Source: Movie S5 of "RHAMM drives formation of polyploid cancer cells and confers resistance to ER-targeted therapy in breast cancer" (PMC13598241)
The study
The authors work on estrogen receptor-positive breast cancer that has become resistant to the drug fulvestrant. They test whether the protein RHAMM (HMMR) has a role in polyploid cancer cells, which they define as cells with more than 4N DNA, and in drug resistance.

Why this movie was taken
To follow chromosomes and spindle in live cells. The cells are cultured human MCF7 breast cancer cells made fulvestrant-resistant (MCF7 FulR), carrying a control short hairpin RNA (shNC), so RHAMM is not knocked down. The authors chose a cell they class as polyploid; a companion movie shows RHAMM-knockdown cells. Green is CENPB-EGFP, a centromere/kinetochore marker; red is tubulin-mCherry, marking microtubules; overlap looks yellow to orange. Single merged fluorescence panel. Images were taken every 3 min; the file has 129 frames, but it is not stated that each frame is one time point. No clock or scale bar is visible in the first and last frames. Whether fulvestrant was present during filming is not stated.

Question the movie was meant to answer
How do the microtubules and centromere signal of this cell behave over time, and what becomes of the cell?

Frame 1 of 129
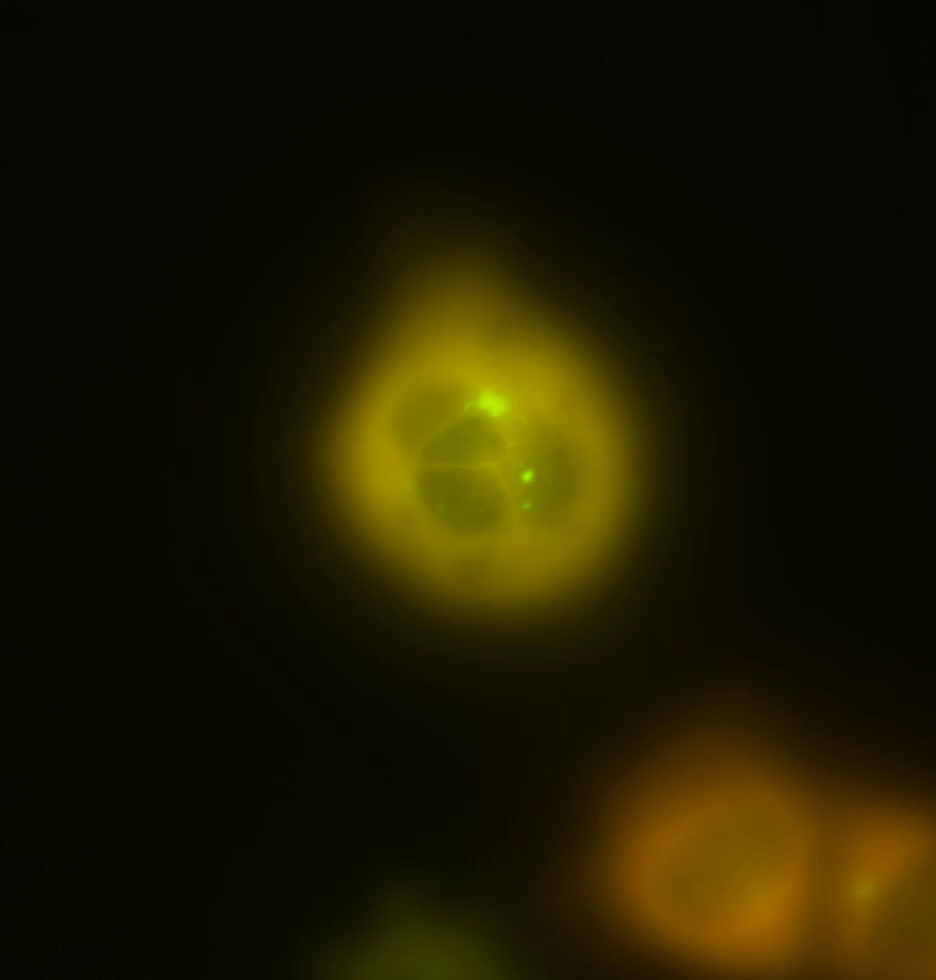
This MCF7 FulR cell appears to be in interphase, with its DNA housed in several nuclei or one deeply lobed nucleus. Tubulin-mCherry fills a rounded cytoplasm but is excluded from about four compartments packed at the centre. Thin seams between them are probably cytoplasm squeezed between nuclei, or folds of the nuclear envelope. Large vacuoles are a less likely alternative, since DNA is not labelled. No spindle is visible, and out-of-focus haze would hide individual microtubules.

In a normal division, duplicated centrosomes organise a bipolar spindle, kinetochores attach sister chromatids to opposite poles, and cytokinesis makes two cells. A polyploid cell has more chromosomes and often extra centrosomes, so it risks multipolar spindles, missegregation or failed cytokinesis. Earlier failures of that kind could have produced this nuclear arrangement, though the movie has not shown its origin. RHAMM binds microtubules and supports spindle assembly in other work; it is retained here, so this is the control.

CENPB-EGFP should mark many centromeres inside nuclei. Instead, one large clump and two smaller foci lie beside or between the compartments, over a diffuse cytoplasmic signal. These may be clustered centromeres or, perhaps more likely, aggregated reporter. The test is whether this cell enters mitosis, what spindle it builds, and whether it divides, stalls or dies.

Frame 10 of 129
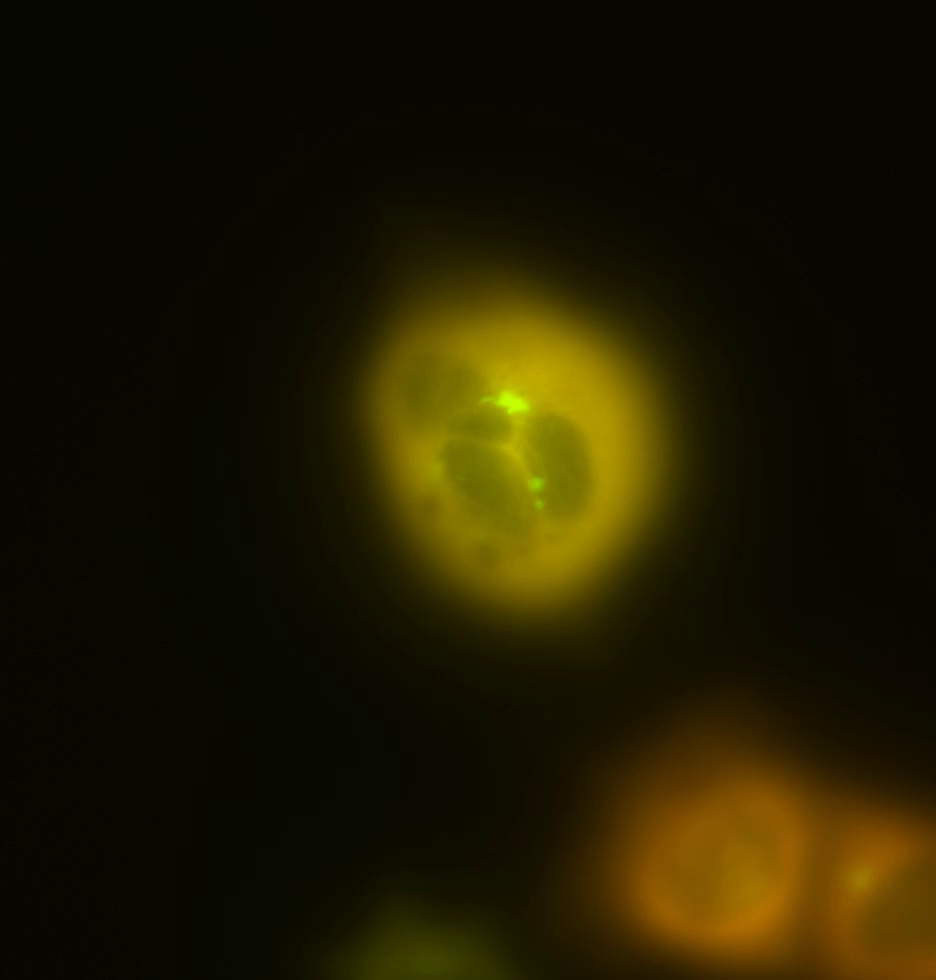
The cell is still in interphase, or at most nearing mitosis: its compartments still exclude tubulin sharply, so their boundaries remain intact and no spindle has formed. They do shift and change shape. The seam between the central pair tilts, the upper member of the pair shows a smaller profile, and tubulin-mCherry brightens where the pair meets the neighbouring compartment. Microtubule motors and the cytoskeleton probably push and rotate soft nuclei or lobes, letting cytoplasm fill the gap. Microtubules gathering around centrosomes there is possible, but a small rotation or focus change could produce the same view.

Faint CENPB-EGFP specks are now visible inside some compartments, as expected for centromeres, which favours nuclei over vacuoles. The large clump and two bright foci stay beside and between them, moving with them without dispersing, which fits aggregated reporter better than individual centromeres. The cell's tapered end also draws in; this could be early mitotic rounding or ordinary retraction.

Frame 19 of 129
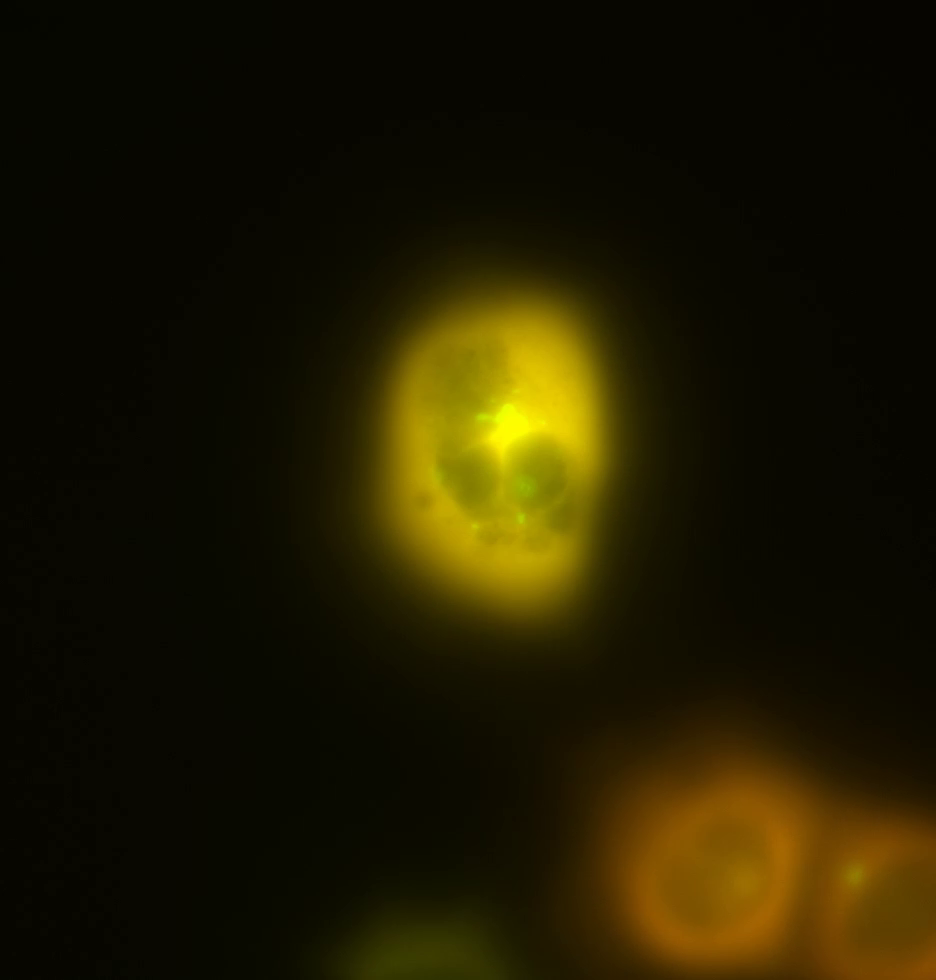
The cell is contracting and its interior is being repacked, slowly at first and then sharply in the last few frames. Its outline narrows by about a fifth while its length barely changes, and cytoplasmic signal from both reporters rises as neighbouring cells stay steady. The same contents probably now fill a narrower, thicker cell. Cortical actomyosin tension could do this at mitotic entry, but retraction or stress would look similar.

The small upper compartment shrinks out of view and bright cytoplasm fills its place. Another compartment narrows and slides toward the lower flank as a rounder profile takes its place, so nuclei or lobes are probably being squeezed past each other rather than lost. Two rounded compartments now sit side by side, with a dimmer one above them. Tubulin-mCherry concentrates in the cleft beside the CENPB-EGFP clump. A centrosomal aster is possible, but no fibres or poles are resolved, and both reporters brighten there, so thicker cytoplasm could explain it. The remaining compartments still exclude tubulin, so I see no spindle or clear envelope breakdown.

The clump persists, still favouring aggregate. Small dark bodies, perhaps vacuoles or micronuclei, become clearer below the compartments.

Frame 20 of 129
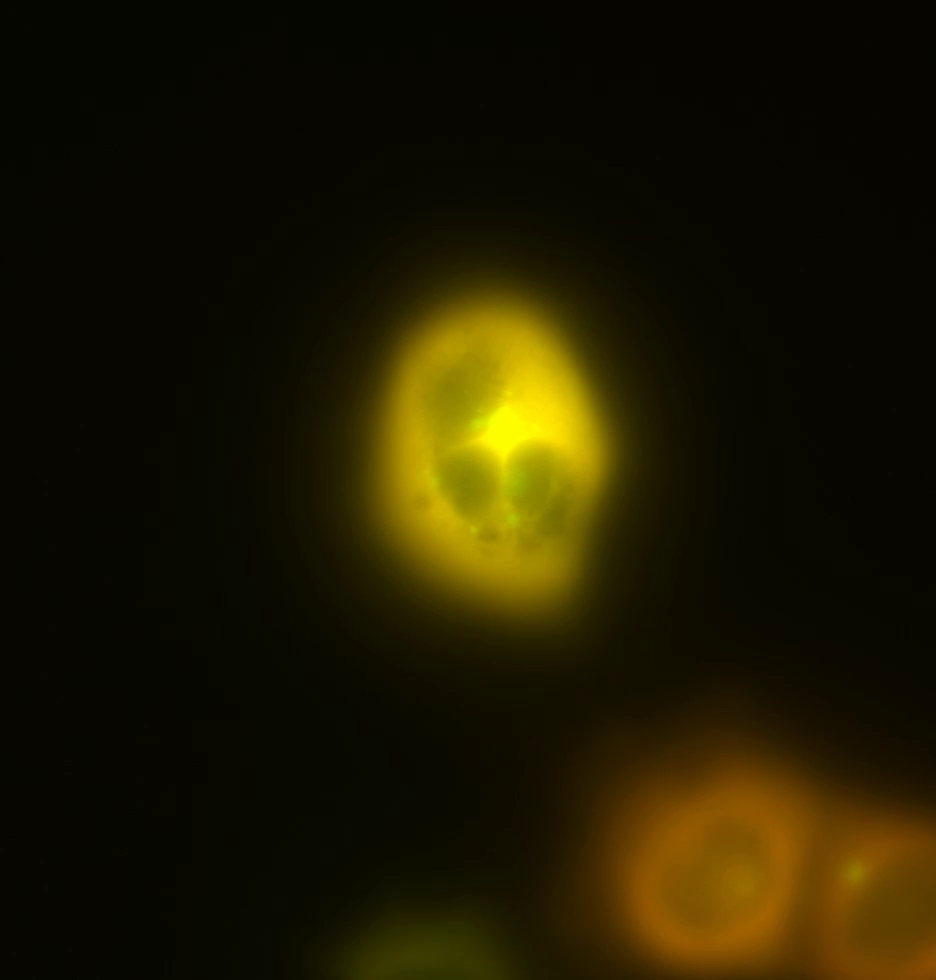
The cell keeps reshaping in this single step but has not visibly entered mitosis: its cortex draws in at the upper end and along one lower flank and bulges beside the paired compartments. Uneven cortical tension, or partial loss of adhesion, probably drives this. Mitotic rounding would be expected to make the outline more even, so this shape does not favour it, although one step is weak evidence.

The cytoplasm wedged between compartments brightens in both reporters until the CENPB-EGFP clump is hard to separate from tubulin-mCherry. Multinucleated cells often gather centrosomes between their nuclei, so microtubules may be concentrating there, but saturation and thicker cytoplasm could give the same result.

Both paired compartments still exclude tubulin, and the one nearer the bulge looks narrower, consistent with squeezing or rotation. The third, dimmer compartment above them now has a clearer edge, perhaps because it has moved closer to focus.

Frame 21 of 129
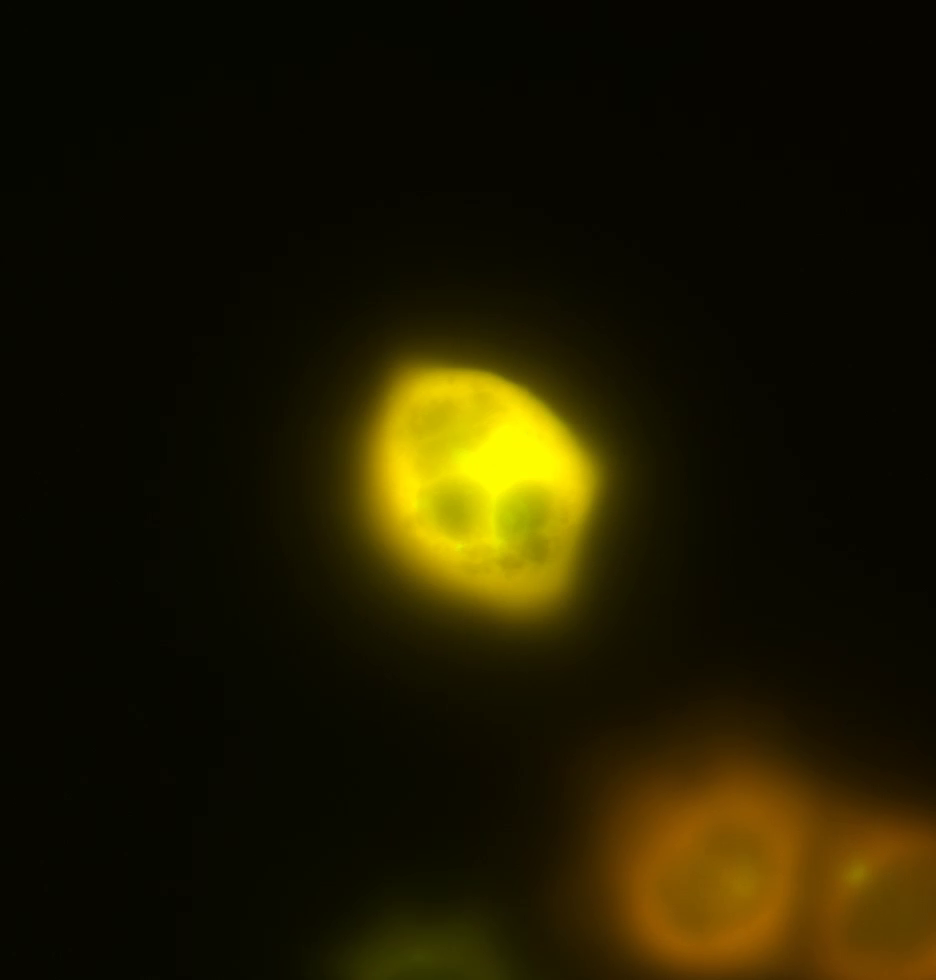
The cell contracts abruptly: its upper end collapses toward the nuclei and its length drops by about a fifth in one step, while its width changes much less. Its footprint shrinks by nearly a quarter. Both reporters brighten through the cytoplasm as neighbouring cells stay steady, so the same contents are probably piled into a shorter, thicker cell. The cortex now runs in taut arcs between two corners, as expected if actomyosin pulls against a few remaining adhesions after others release. Mitotic rounding would normally smooth such corners, so stress-driven retraction, perhaps early in cell death, gains weight, though I see no clear blebs or fragments.

The paired compartments still exclude tubulin, and the third fades, probably because thicker cytoplasm now overlies it; no spindle is visible. The saturated region between them spreads toward the bulging flank in both reporters, which favours displaced cytoplasm over the microtubule gathering I suggested earlier. It hides the CENPB-EGFP clump, whose fate cannot be read here.

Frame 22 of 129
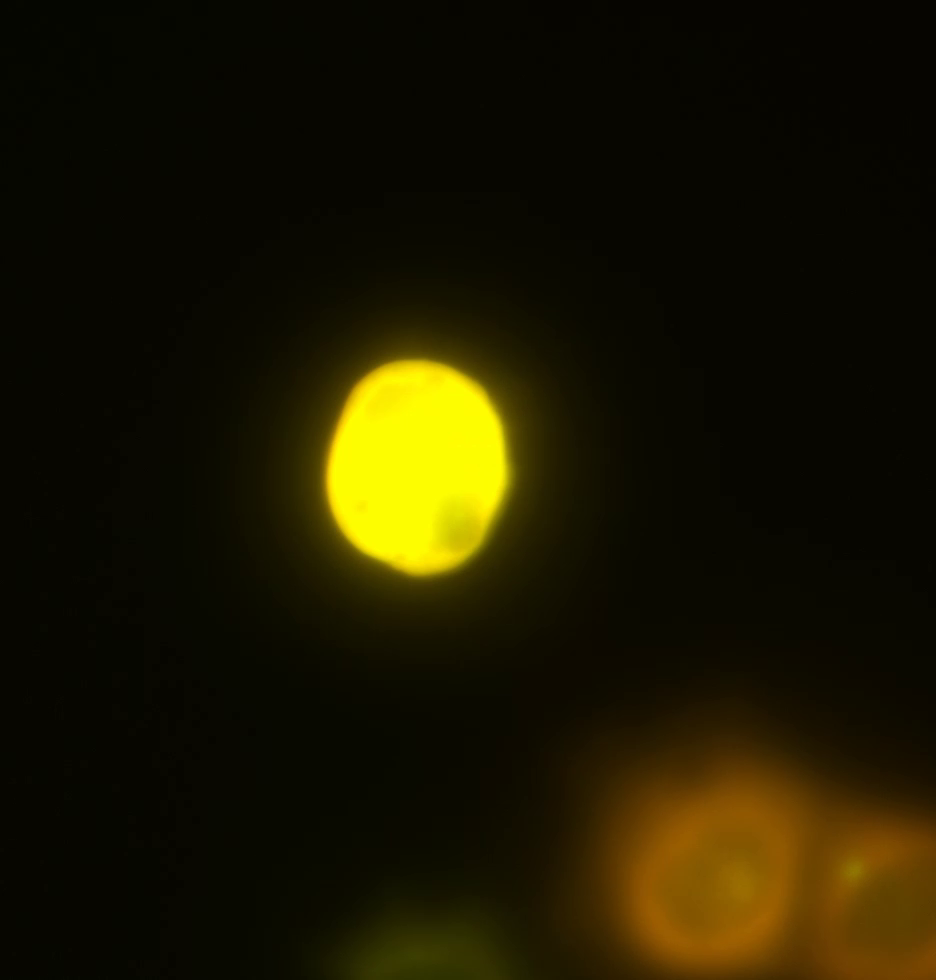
The cell lets go of its last corners and rounds into a compact, smooth oval, losing roughly a third of its footprint in one step. It also shifts away from the pointed flank, as expected if the adhesion there released and cortical tension pulled the body toward the side still attached. Both reporters now saturate almost everywhere while neighbouring cells stay steady, so the same contents are probably heaped into a taller cell; true volume loss, as in apoptosis, would also concentrate them.

This smooth outline restores mitotic rounding as a possibility, which my last note had downweighted because of the corners. The abrupt, lopsided collapse still fits detachment or early death, but no blebs or fragments are visible.

One compartment near the lower flank remains dim, perhaps an intact nucleus. Its partner is lost in the glare, which is not evidence of envelope breakdown, and any spindle or the CENPB-EGFP clump would be hidden too.

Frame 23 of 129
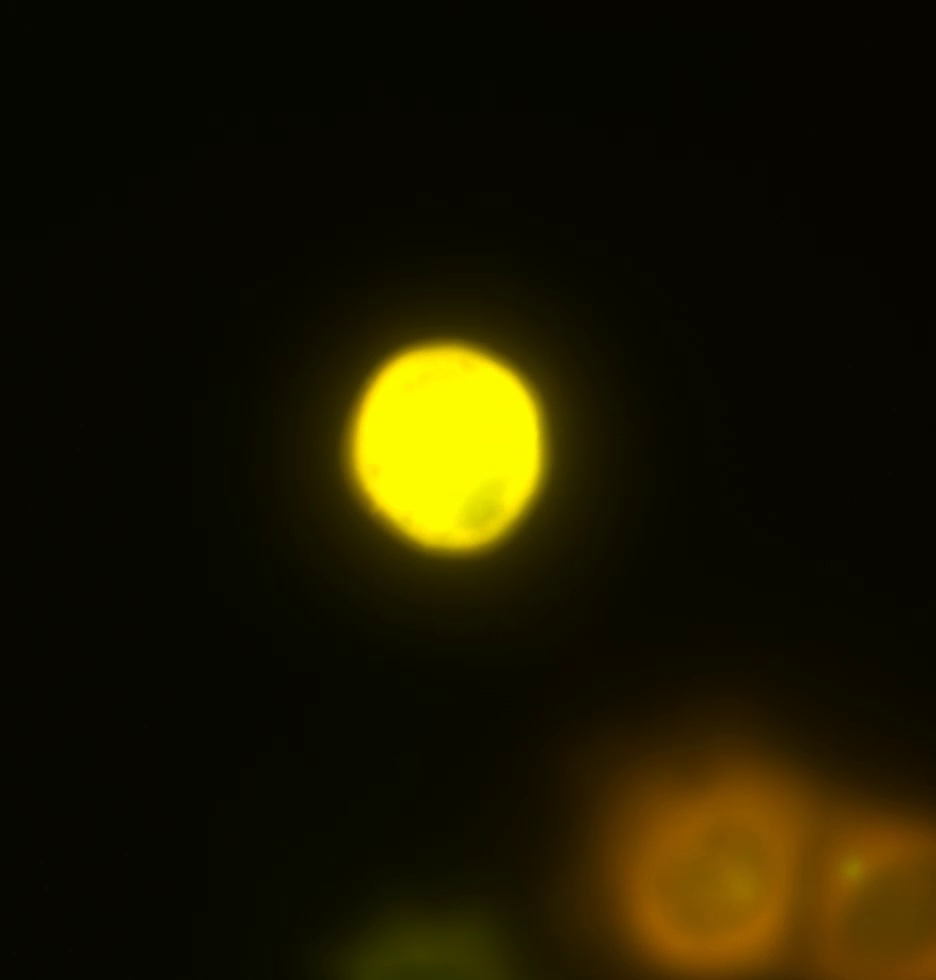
The cell has stopped collapsing and is settling into a near-sphere: its length shortens slightly while its width grows, leaving the footprint about the same. Evenly distributed cortical tension would do this once most adhesions have let go. The whole cell also slides by roughly a sixth of its diameter while its neighbours stay put, so it is probably held only loosely. Its edge softens too, as if it is rising off the focal plane.

The end of shrinkage, with a smooth outline and no blebs, weakens my suggestion of early apoptosis a little. Mitotic rounding gains some weight, but simple detachment would look the same.

The dim compartment keeps its place near the lower flank, so the cell has mostly shifted rather than rolled, but its profile narrows. Cytoplasm may be covering an intact nucleus, or its envelope may be starting to open; saturation still hides any spindle or centromeres that could decide.

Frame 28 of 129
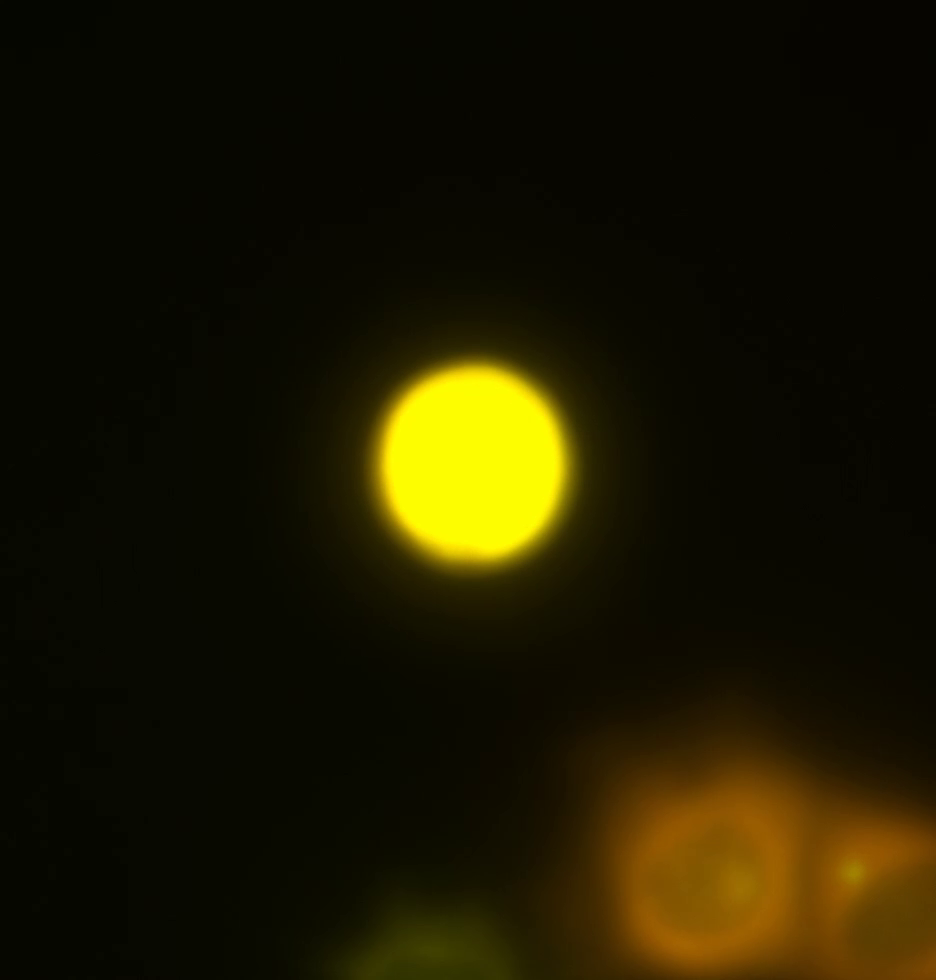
The cell finishes rounding and then holds as a smooth sphere. The last small irregularities along its lower flank fade, its footprint stays nearly constant, and its slide slows to a slight drift. Even cortical tension balanced by internal pressure would keep this shape, and the absence of blebs or fragments further weakens early apoptosis. Mitotic rounding fits, though a detached interphase cell could look the same.

The last tubulin-poor compartment is longer and clearer in frame 24, so the narrowing I noted at frame 23 was not a steady trend. It then vanishes in one step and does not return. Nuclear envelope breakdown could do this, because cytoplasmic tubulin floods the nuclear space within minutes in other dividing cells. However, the cell's edge softens in the same step, so the cell may have risen or rolled, covering an intact nucleus with cytoplasm. Saturation of both reporters still hides any spindle or centromeres, so mitotic entry is plausible but unproven.

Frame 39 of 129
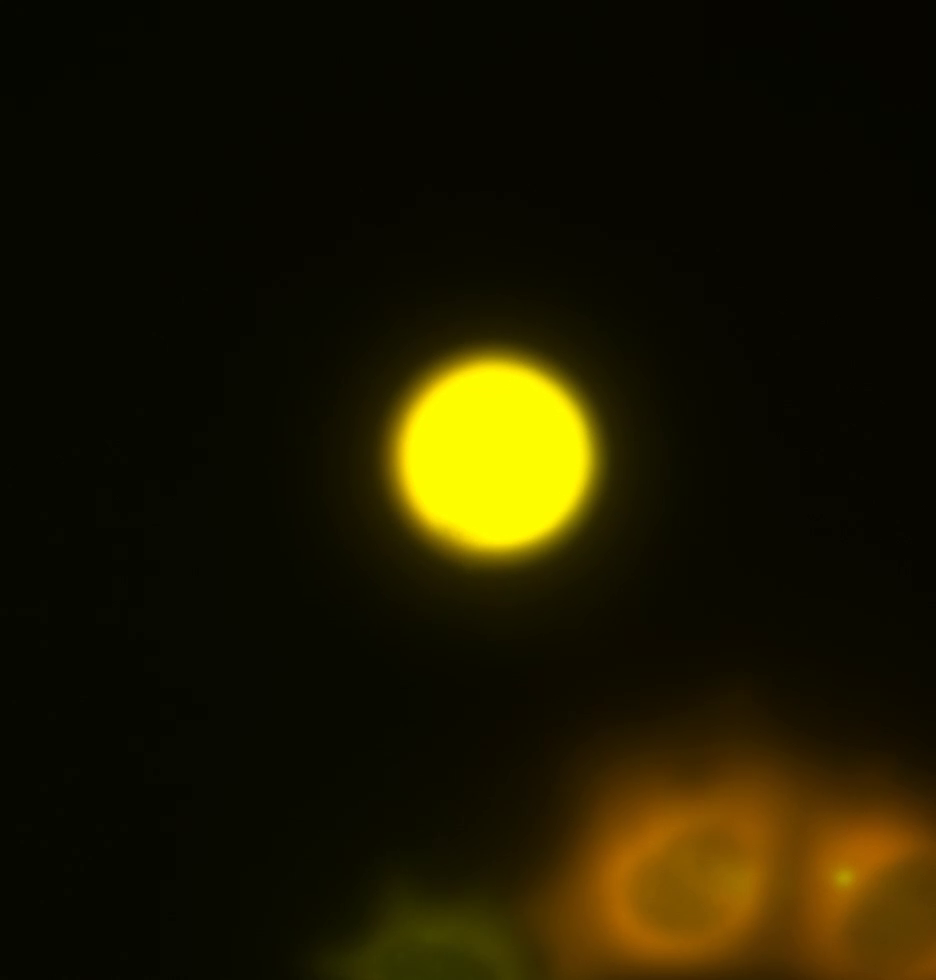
The cell holds its rounded state, with no elongation, cleavage furrow, blebbing or fragmentation. It widens slightly into a more even sphere and drifts sideways by about a ninth of its diameter, so cortical tension and internal pressure stay balanced while its grip on the substrate is probably weak.

If each frame is one 3-min time point, the cell has now been compact and round for about 50 min. Apoptosis would often have produced blebs by now, so early death loses further weight. A mitotic cell would hold this shape while the spindle checkpoint waits for kinetochores to attach, and a polyploid cell may need longer because it has more chromosomes and perhaps extra poles. A detached interphase cell could still look the same.

A shallow, dimmer dent in the lower edge shifts sideways early on and then stays put. It could be a small cortical fold or remaining attachment, and it does not deepen like a furrow. Both reporters remain saturated, so spindle and centromeres cannot be read.

